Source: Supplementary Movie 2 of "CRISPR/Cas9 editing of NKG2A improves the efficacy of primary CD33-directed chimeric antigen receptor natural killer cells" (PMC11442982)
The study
The authors take natural killer (NK) cells from healthy human donors, give them a chimeric antigen receptor against CD33 (CAR33), knock out KLRC1 (the gene for the inhibitory receptor NKG2A), or do both, and test them against acute myeloid leukemia cells.

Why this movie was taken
It is one of a set of live killing assays, with one movie per NK cell type and one of leukemia cells alone. Here the NK cells are non-transduced (NT-NK: no CAR, no knockout), mixed with cells of the human leukemia line OCI-AML2 at 0.5 NK cells per leukemia cell. Leukemia cells express GFP (green when viable); NK cells are unstained; Annexin V dye (red) labels apoptotic cells. Single panel, colours over a transmitted-light image, IncuCyte S3, 10x, fibronectin-coated well. Clock at lower right runs from 0 h to 26 h 30 min; the methods give one image every 30 min, but the file has 41 frames, so the frame spacing is uncertain. Scale bar 400 µm; field 1.75 x 1.29 mm.

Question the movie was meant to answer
What happens to the number, arrangement and Annexin V labelling of the leukemia cells over time with unmodified NK cells?

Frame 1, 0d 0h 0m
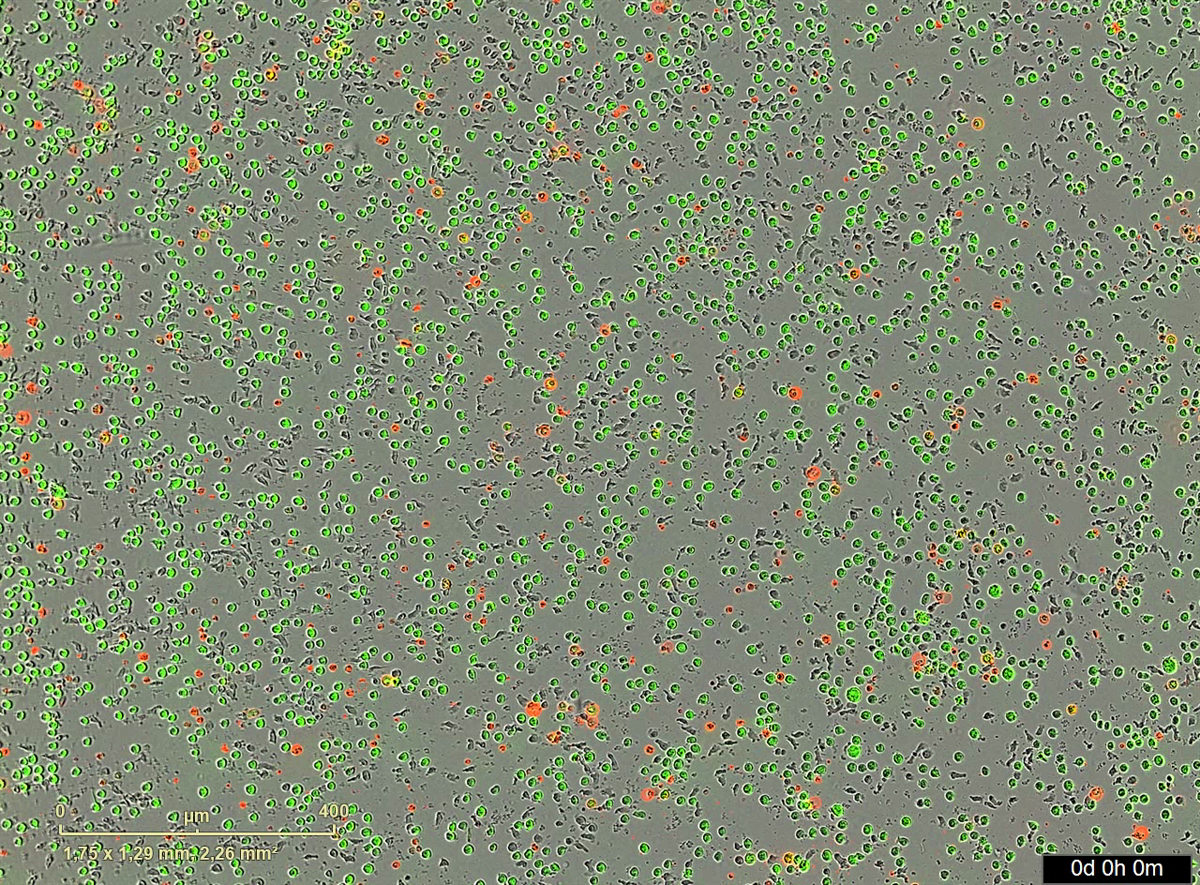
Two human cell populations share this well: OCI-AML2 leukemia cells and unmodified donor NK cells, seeded at one NK cell per two targets. From other work, an NK cell crawls until it touches a target, then weighs activating signals (such as NKG2D and DNAM-1) against inhibitory ones, including NKG2A binding HLA-E and KIRs binding classical HLA class I. If activation wins, it releases perforin and granzymes into the synapse, and the target's caspases are switched on. Phosphatidylserine then flips to the outer membrane, where Annexin V binds it. With no CAR33 and NKG2A intact, this well tests how far natural recognition alone restrains leukemia growth.

At the start, the leukemia population is largely viable: most cells are round, GFP-positive and Annexin V-negative, lying singly or in small loose groups. The smaller unlabelled cells between them are often elongated or irregular; such cells are missing from the companion well of leukemia cells alone, so they are very probably NK cells that have attached to the fibronectin and polarized to migrate. A minority of cells already bind Annexin V. Those that also carry GFP are probably dying leukemia cells, while small GFP-negative ones could be dead NK cells or leukemia remnants. Leukemia cells alone show less than half as much Annexin V at this time, so handling losses explain only part of this baseline; dead NK cells or early killing probably add the rest, and one frame cannot separate them.

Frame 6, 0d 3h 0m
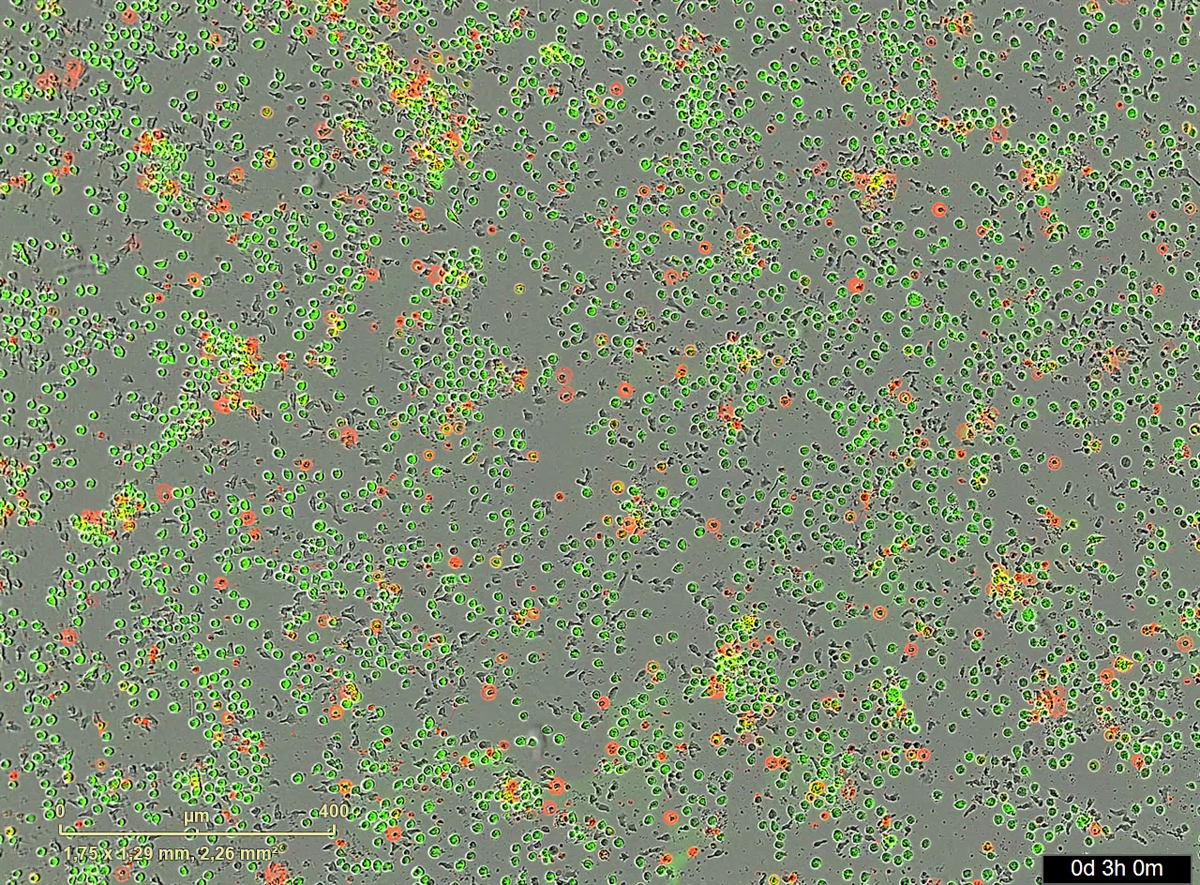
The two populations are now pulling together into mixed clusters, and leukemia cells are beginning to die within them. The first compact cluster is clear by 1 h 30 min. By 3 h several groups have formed, leaving emptier ground between them. NK cells probably drive this by crawling, binding targets through LFA-1 and ICAM-1 and dragging the loosely attached leukemia cells along. In the companion well without NK cells, leukemia cells form no such clusters and keep their places relative to one another, so leukemia cells sticking to each other, or drift in the medium, cannot easily explain it.

Annexin V-positive area has nearly doubled since 0 h, whereas it stays almost flat without NK cells, so this early rise depends on NK cells being present. Many labelled cells in the clusters still carry GFP, which marks them as leukemia cells that expose phosphatidylserine before losing their GFP. Onset within hours fits granule-mediated killing by the more readily activated NK cells. However, dying cells may also be stickier and gather there, and synapses cannot be resolved at this scale. Most leukemia cells, including many inside clusters, remain GFP-positive and Annexin V-negative, so contact alone has not yet been enough to kill them.

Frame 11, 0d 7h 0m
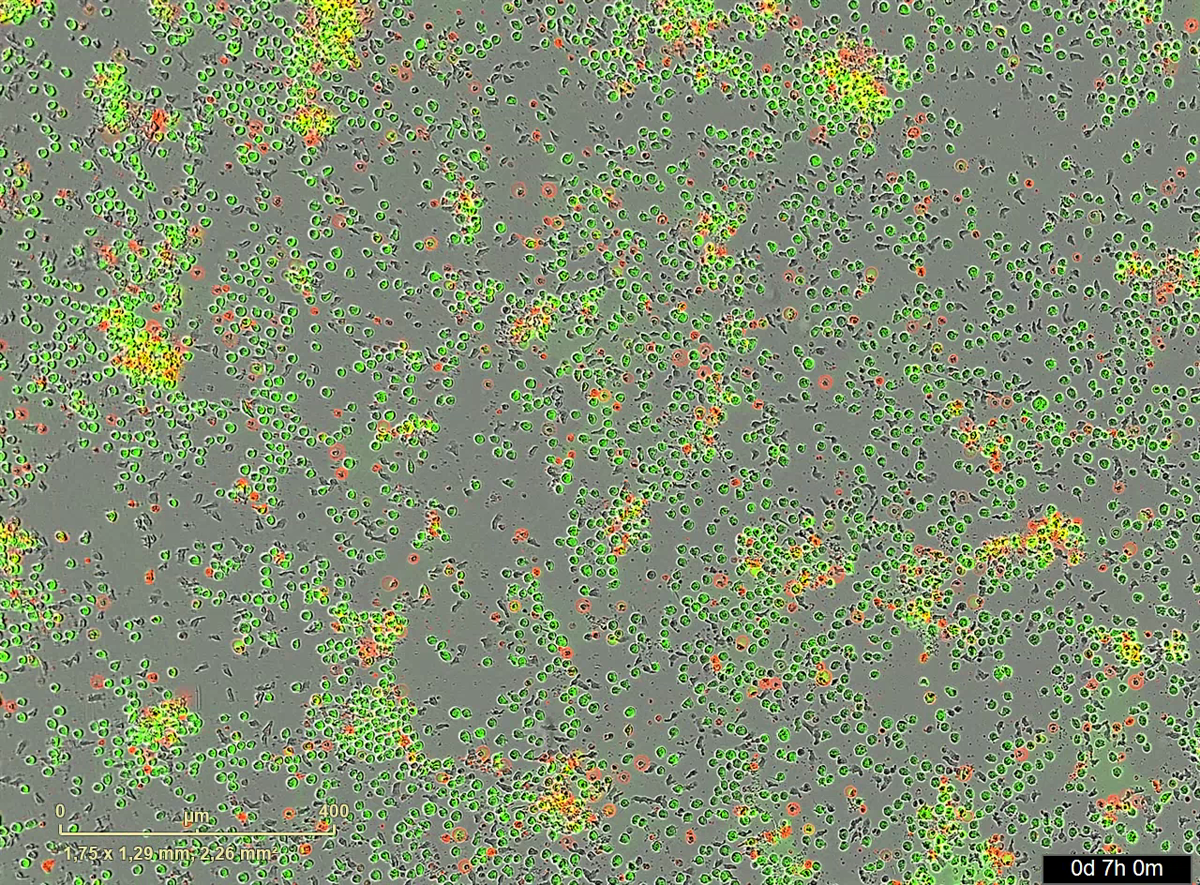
The mixed clusters are merging into fewer, denser aggregates, and leukemia cell death is concentrated inside them. The groups stay fluid: between 3 h 30 min and 4 h 30 min they stretch into strands and change shape from one image to the next, and by 6 h 30 min several are compact masses. Such rapid remodelling fits NK cells crawling and pulling on bound targets; leukemia cells filmed without NK cells show no comparable regrouping. In other systems, activated NK cells also release chemokines such as CCL3 and CCL5, which could draw in more cells.

Cells carrying both GFP and Annexin V now pack the cluster cores, suggesting local killing, although stacked neighbours can mimic double labelling. Gathering of already dying cells remains possible. Between clusters, many leukemia cells stay Annexin V-negative even beside NK cells, and their number changes little, while the leukemia-alone population grows by about 15% over the same hours. NK cells therefore seem to slow the increase without reversing it. OCI-AML2 is known to be relatively insensitive to natural NK killing (PMC9007937), and NKG2A and KIR signals probably hold many encounters below the activation threshold.

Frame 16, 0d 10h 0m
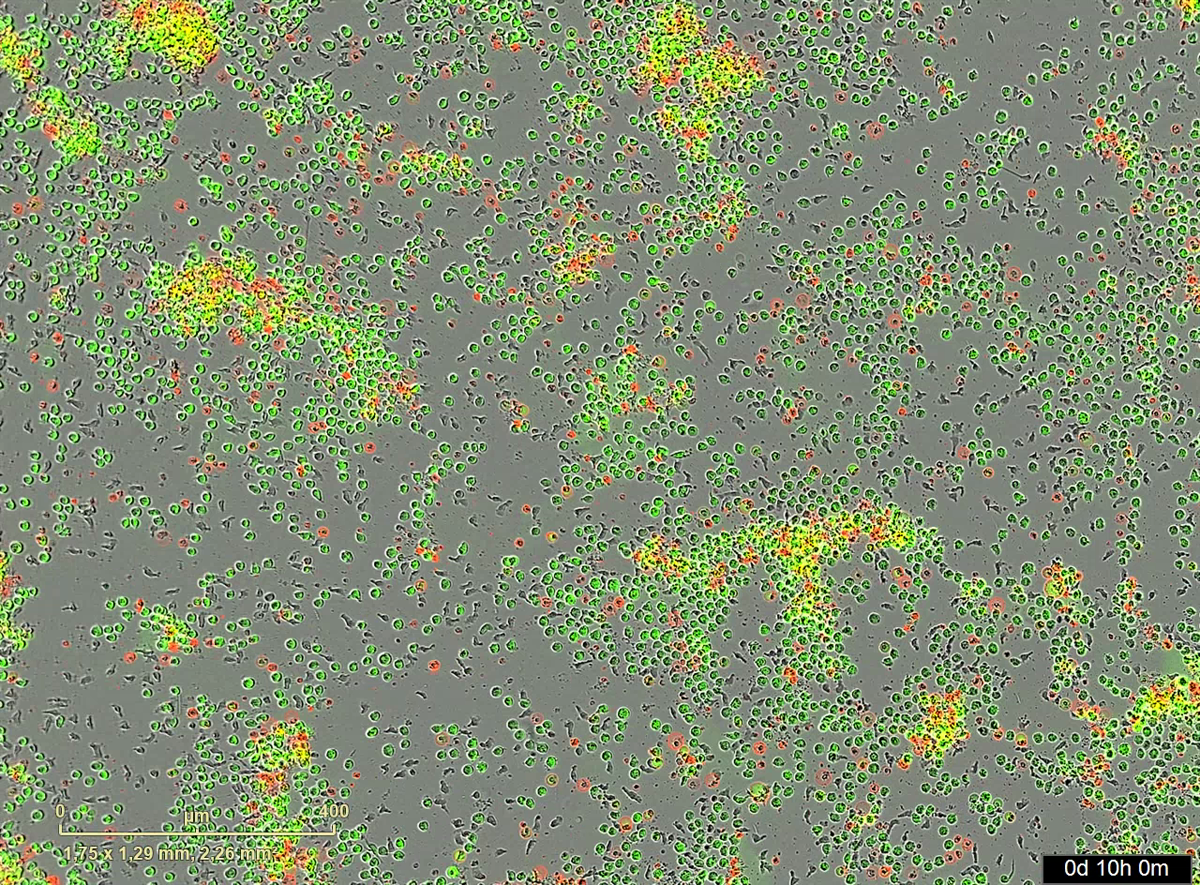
The leukemia cells are being gathered into larger, branching aggregates, while their increase has stalled without visible depletion. By 9 h 30 min neighbouring groups have joined into a long band and a broad arch, where Annexin V-positive cores are fringed by many GFP-positive, Annexin V-negative cells. Many leukemia cells at these margins therefore survive close to dying neighbours and NK cells, which fits natural recognition that triggers killing in only some encounters. The count of viable cells outside the cores stays nearly level over these hours, whereas leukemia cells alone increase by nearly a fifth. Killing and division may therefore be close to balance, although cells drawn into the crowded cores escape the count.

The ground they vacate still holds many elongated, unlabelled cells, presumably NK cells gripping fibronectin. The whole imaged area shifts sideways by about 85 µm between 9 h 30 min and 10 h, so the cluster that slides almost out of view has not migrated that far. Beyond this shared shift, clusters still change shape and position, probably through NK traction. Annexin V enrichment in the cores may partly reflect the merging of already dying clusters, not only fresh killing.

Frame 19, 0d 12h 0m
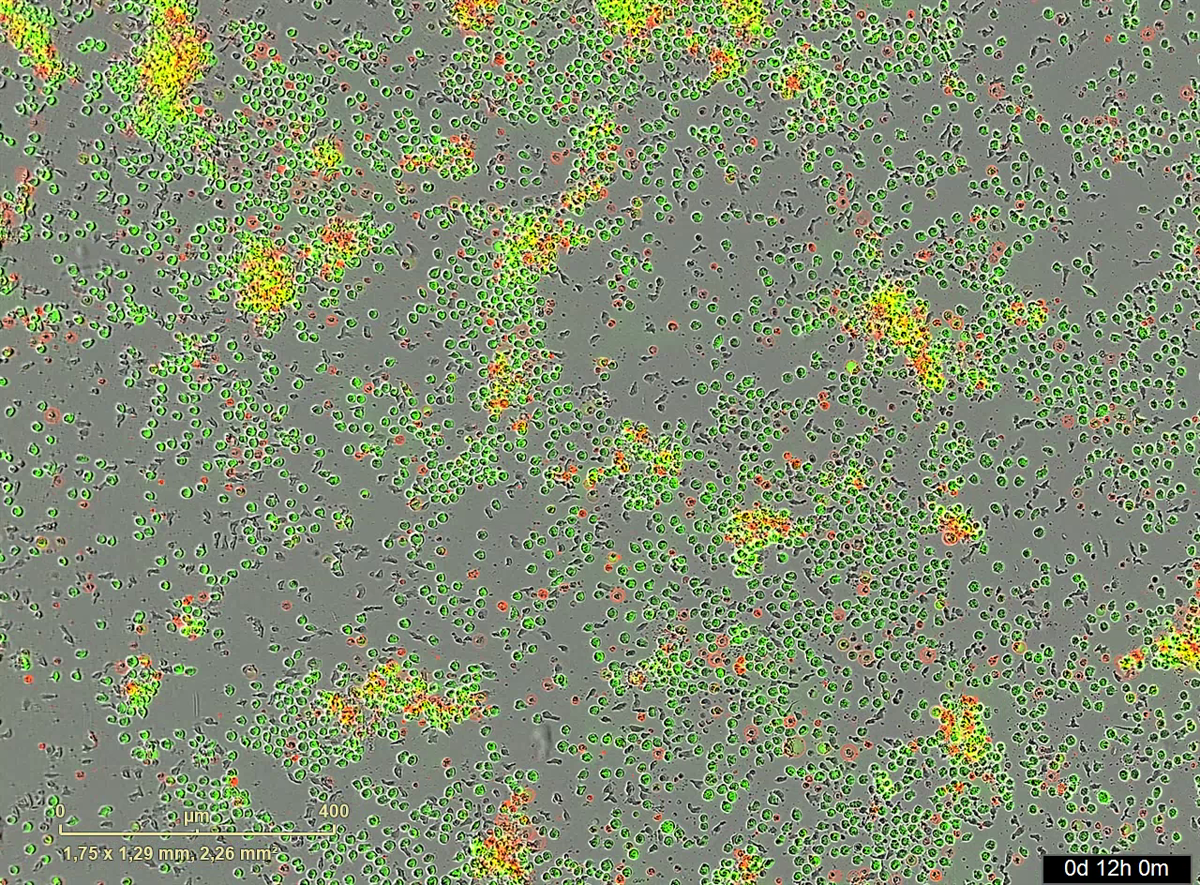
The aggregates prove reversible: the large assemblies come apart, and many viable leukemia cells are released from them. By 11 h the arch has broken into separate clumps, and the long band has lost its viable tail, leaving two compact Annexin V-rich cores that persist to 12 h. GFP-positive, Annexin V-negative cells now lie as loose carpets around such cores, while others join a new strand between 11 h 30 min and 12 h. This corrects my earlier picture of steady merging into ever larger aggregates.

Cells in the cores apparently cohere more strongly, probably because dying cells and debris stick together or NK cells bind them there. Viable cells seem only weakly held, so NK cells crawling among them could redistribute them. Medium movement is a weaker explanation, because leukemia cells kept alone hold their relative positions within a few micrometres over 30 minutes. The abundance of viable cells beside elongated, presumably NK, cells suggests that many contacts still end without killing. Annexin V labelling has not clearly spread through the carpets, and leukemia cells show no net loss; outside the cores they have begun to increase slightly.

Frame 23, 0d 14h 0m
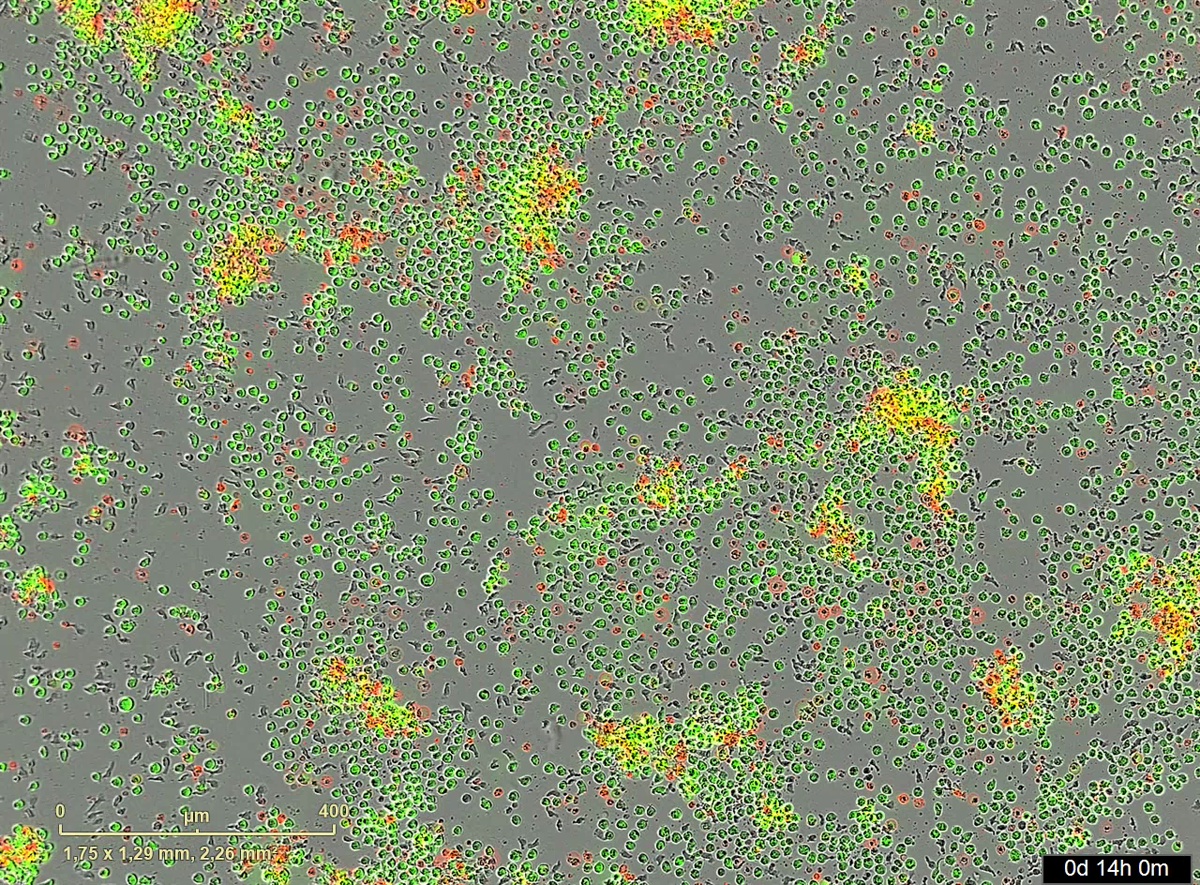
The leukemia cells keep regrouping around dying cores, and unmodified NK cells still have not visibly thinned them. The loose strand present at 12 h shortens within an hour into one dense aggregate with a broad fringe of GFP-positive, Annexin V-negative cells. A second core shifts toward a smaller neighbour and appears to join it by 13 h 30 min, so the Annexin V-rich cores hold together as units while the viable cells around them regroup.

Another Annexin V-rich aggregate appears between 13 h 30 min and 14 h, on ground that held mainly viable cells. So many cells are unlikely to have been recognized, killed and labelled together in 30 minutes; already dying cells were probably gathered or carried in. Cluster growth is therefore a poor measure of the killing rate.

Between cores, Annexin V-positive cells remain scattered among abundant viable ones, even beside elongated, presumably NK, cells. Killing probably continues at a low rate, with any losses possibly masked by division.

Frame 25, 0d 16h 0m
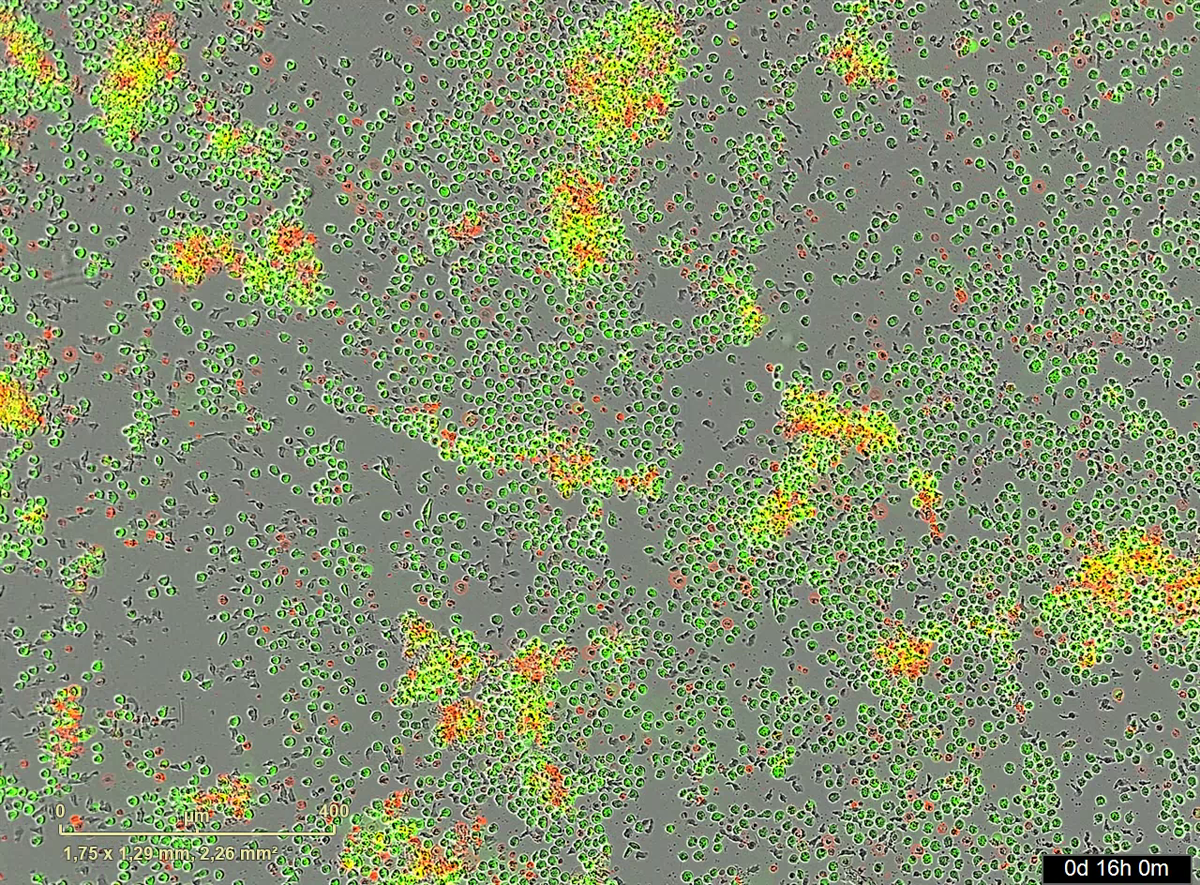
The viable leukemia population is now growing, and unmodified NK cells clear no visible gaps in it. By 16 h, GFP-positive, Annexin V-negative cells form broad, nearly confluent carpets across the centre and toward the right, and the GFP-positive area has risen by about a fifth in two hours. OCI-AML2 cells kept alone in this assay double in about 17 h, so division would supply roughly half of that; the rest probably moved in across the field edges or spread from piled-up clusters.

The Annexin V-rich cores also prove less cohesive than I suggested at 14 h. By 15 h a smaller core has drawn up against the left limb of the arch at the centre right; by 16 h it remains joined there, but the arch's right limb has broken off as a small fragment. Elsewhere, viable and dying cells line up along a sharp carpet edge, while elongated, presumably NK, cells remain on the ground beyond it. This fits crawling NK cells gathering weakly attached leukemia cells. Annexin V-positive cells remain scattered through the carpets without spreading as a front, consistent with sporadic killing, although spontaneous death cannot be excluded.

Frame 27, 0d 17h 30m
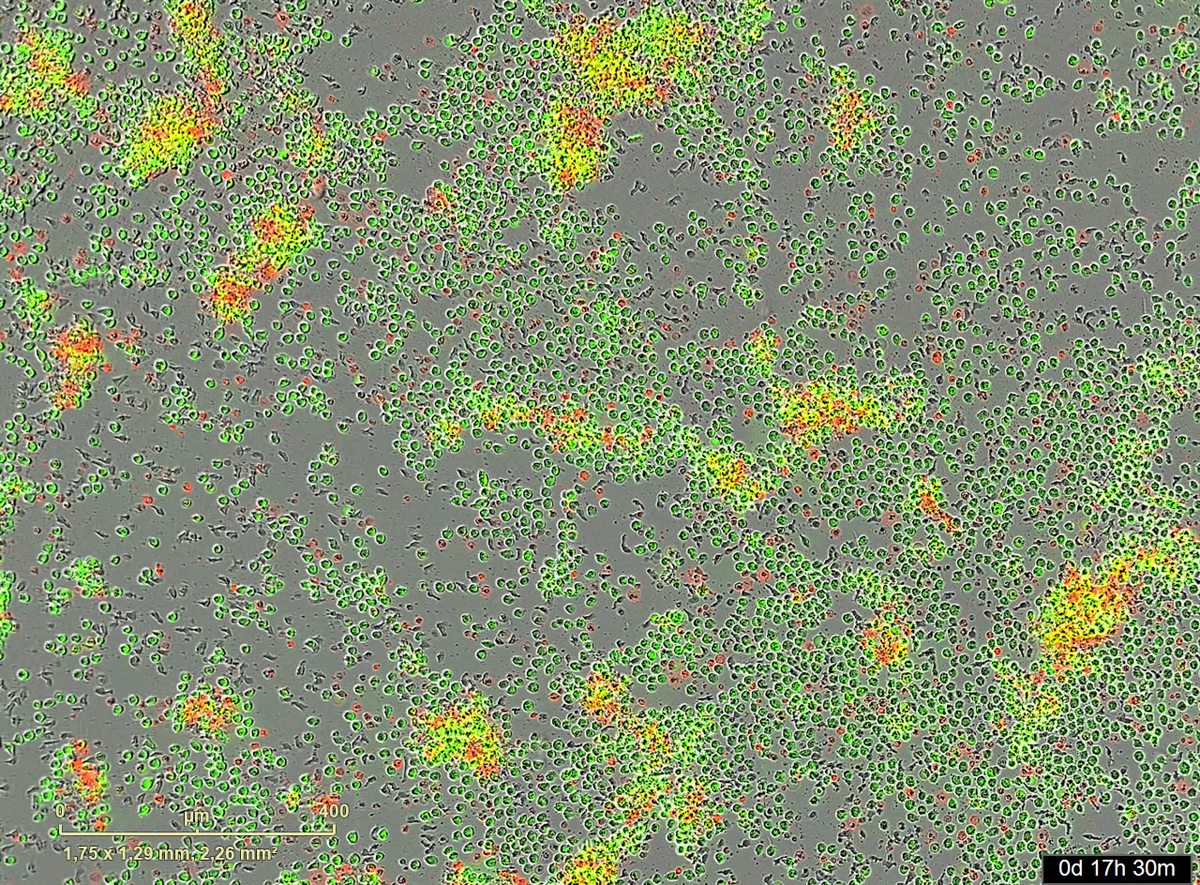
The viable leukemia cells are still relocating rather than disappearing, and they now crowd the lower right into a nearly continuous sheet. The ground just below the central band has thinned by 17 h 30 min, but few Annexin V-positive cells mark it, so displacement explains this gap better than killing. Elongated, presumably NK, cells remain there. The carpets move, but the number of viable cells in the field still edges upward, so the growth seen at 16 h was not merely a passing concentration of cells.

The dying cores keep exchanging partners: two near the centre right fuse into one body by 16 h 30 min and separate by 17 h 30 min, while two above the centre come into contact.

Among the viable cells, some Annexin V-positive cells are large, pale and almost without GFP. They are probably late-dying leukemia cells whose membranes have leaked GFP, though their origin cannot be proved. They remain scattered among healthy neighbours, so death still looks sporadic, whether NK-driven or spontaneous.

